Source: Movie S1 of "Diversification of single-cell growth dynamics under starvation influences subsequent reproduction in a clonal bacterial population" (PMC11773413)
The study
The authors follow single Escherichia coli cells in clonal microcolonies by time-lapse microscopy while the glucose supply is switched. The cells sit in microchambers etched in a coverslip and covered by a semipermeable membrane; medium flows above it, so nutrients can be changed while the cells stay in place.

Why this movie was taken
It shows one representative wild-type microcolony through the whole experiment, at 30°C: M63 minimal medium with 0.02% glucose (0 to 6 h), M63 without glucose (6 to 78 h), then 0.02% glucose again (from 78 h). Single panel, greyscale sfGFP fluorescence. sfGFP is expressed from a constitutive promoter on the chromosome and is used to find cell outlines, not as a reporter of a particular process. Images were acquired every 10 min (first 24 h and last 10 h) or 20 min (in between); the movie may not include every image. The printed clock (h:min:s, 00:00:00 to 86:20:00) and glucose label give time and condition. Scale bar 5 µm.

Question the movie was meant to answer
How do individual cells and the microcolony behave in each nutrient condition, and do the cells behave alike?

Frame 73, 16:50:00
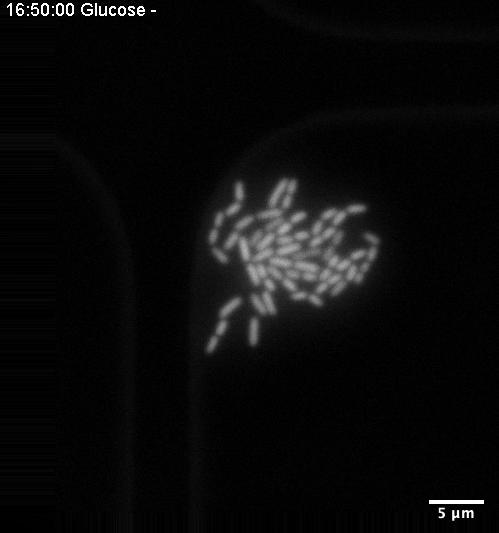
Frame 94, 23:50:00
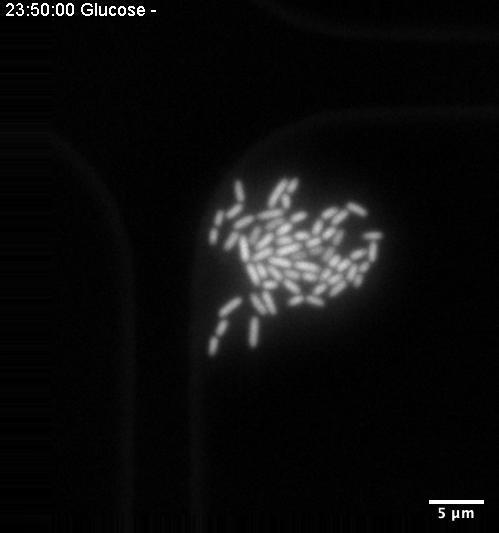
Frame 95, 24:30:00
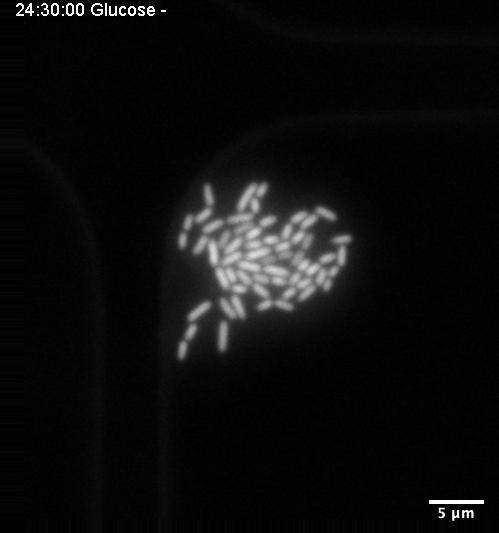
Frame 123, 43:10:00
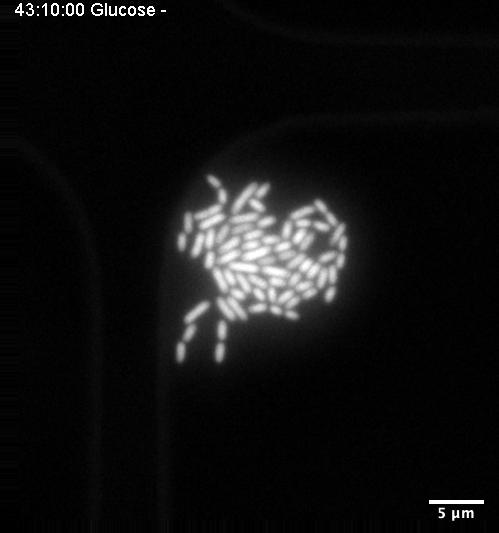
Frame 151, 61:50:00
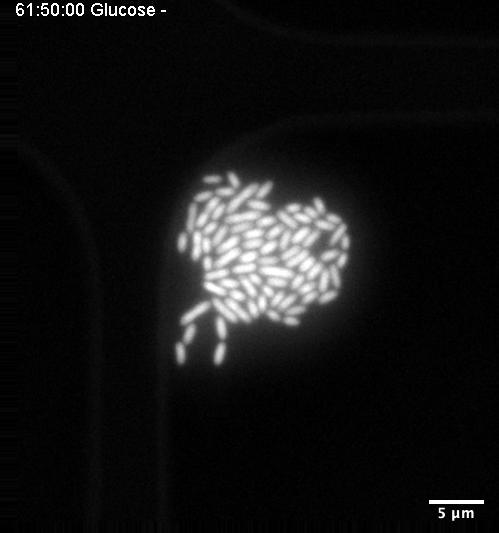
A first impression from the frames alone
Cells elongate and then divide for about two days without supplied glucose, and may never have fully stopped growing. After reductive division ends, rods still lengthen and then split. The isolated lower rod goes from about 2.8 µm to two daughters that together are about a third longer. Rough gains in summed length are about 5% over 7 h (to 23:50), a fifth over 19 h (to 43:10), a fifth over 19 h (to 61:50) and 5% over the last 16 h. These correspond to about 0.7, 1, 1 and 0.3% per hour. The apparent plateau at 17-24 h could therefore be the same slow growth seen over a shorter window, followed by a real decline after 62 h. Septation after elongation differs from the reductive division expected at starvation onset. The few visible lysed cells seem too small a carbon source. Trace carbon in the medium or tubing, compounds leaching from the covering membrane, or dead cells elsewhere are possible; the source is a guess.

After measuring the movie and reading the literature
Starved bacteria keep growing slowly and dividing
After their glucose was removed, the E. coli in this colony nearly stalled for several hours, then most of them lengthened by roughly one percent an hour and some divided over the next two days; the paper already reports this very slow growth, and what carbon pays for it remains untested here.

The carbon source behind this growth cannot be tested with these movies. What can be seen is how the cells behave.

When glucose goes, this colony almost stalls. Cells still split, but they do not grow first: 9 of 10 early splits (before 16.8 h) show at most 5% prior growth, as in reductive division. Later, the behaviour changes. Between 24.5 and 43.2 h, 33 of 58 tracked objects grew by more than 10% and none shrank by more than 5%; all 16 later splits in the long tracking run followed measured growth. The isolated lower rod went from 2.83 µm to a pair spanning 3.85 µm, with no change in width. Growth then fades: in the last 16 hours 29 of 71 grew by more than 10% and 11 shrank.

The first reader's rates are roughly right: 0.7-0.9 %/h at 24-62 h and 0.3-0.5 after. Two cautions apply. Brightening and glow can inflate measured area on a fixed image by about 11% at the brightness rise seen here, so perhaps a fifth of the total gain is optical. And growth was much slower before 24 h, 0.09-0.7 %/h by different masks, so an uneven near-stall fits better than one unbroken rate.

It repeats in both other movies. The second wild-type colony grew faster on its first glucose-free day. Both fadE colonies stalled, grew to about 43 h, then nearly stopped or shrank.

The paper already reports this. It says growth did not completely stop, plots 40 colonies and single-cell traces with a stall, elongation and division, and lists 221 cells that were born and divided without glucose, with a median of 1580 min.

The authors favour stored fatty acids. Their fadE mutant supports a need for fat breakdown later, but not at first. Colony deaths do not explain growth: most colonies had none. Outside carbon remains possible. Flow was off for most of starvation, and a chip with flowing carbon-free medium gave complete arrest. Day-one rates also differ about two- to fourfold between the 1-day and 3-day experiments. But one of four colonies was growing before flow stopped. Starved Bacillus growing on lysed cells is the nearest tested precedent. The observation is real and already published; only its fuel is open.

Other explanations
1. Brightness, saturation or focus artefact. For: simulated clipping and glow inflate area by up to 11-21%. Against: rod width constant, splits visible, area rises at 50-62 h with flat brightness. As the whole cause, 0.03; as a partial contributor, likely.
2. Delayed reductive division only. For: 9 of 10 splits before 16.8 h show <=5% prior growth, so it is the right account of the early period. Against after 24.5 h: 16 of 16 splits follow growth. Later period 0.02.
3. Stored fatty acids alone (authors). For: fadE growth ends early and few mutants recover. Against: early fadE growth is equal to wild type. A roughly 50% area gain seems large for lipid reserves (inference; area is not dry mass). 0.3.
4. External carbon as main source (residual glucose, medium, tubing, membrane). For: flowing carbon-free M9 in another chip gives lasting arrest. Day-1 lineage rates differ between experiments with one stated protocol: about 5-6e-4 per min in the 1-day set against 1.4-2.4e-4 in the 3-day set, which suggests a run-dependent supply (inference). Against: no measurement. 0.35.
5. Dead-cell recycling inside the colony. Against: most of the 40 colonies have zero lysed cells yet grow; rho -0.134, P=0.409. 0.07.
6. Less light after the interval change at 24 h. Against: S2 and both fadE colonies grow before 24 h. 0.05.
Rivals 3-5 can combine.

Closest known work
PMC11773413 (source, opened): the same result on 40 colonies. Left as new: only the unanswered carbon-source question and the note that flow was off for most of starvation.
PMC13639054 (opened, passages): E. coli switched to flowing carbon-free M9; all cells stop within minutes, remain arrested and divide only reductively. Same early reductive divisions; opposite on later growth. Different medium and chip.
PMC6385201 (opened, passages): starved Bacillus subtilis grows with a doubling time near 4 days, fed by lysed cells. Same kind of starvation growth; different species, and its nutrient source was tested.
PMC5296608, PMC7273699 and PMC6217170: search abstracts only, not opened; leads on recycling, maintenance cost and glucose pulses.

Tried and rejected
Glow as sole cause: rejected, though a fixed-frame simulation shows it can inflate area, so rates are upper-leaning. The 17-24 h plateau as the same rate seen briefly: not supported by the strict mask (0.09±0.05 against 0.74±0.05 %/h), weakly open with looser masks. The isolated rod gained 10% from 15.8 to 23.8 h, which goes against a full stop of every cell. First segmentation included chamber-wall objects and was replaced. Earlier overlap tracking gave 59% of cells growing >10% and 8, 7 and 6 splits; the stricter rerun gives 33 of 58 and 4, 7 and 4 persistent splits, one of those 15 with only 1% prior growth in its window. The later count is used. Hourly fits are too noisy to date the restart. S2 scale bar not detected, so only its rates are used.

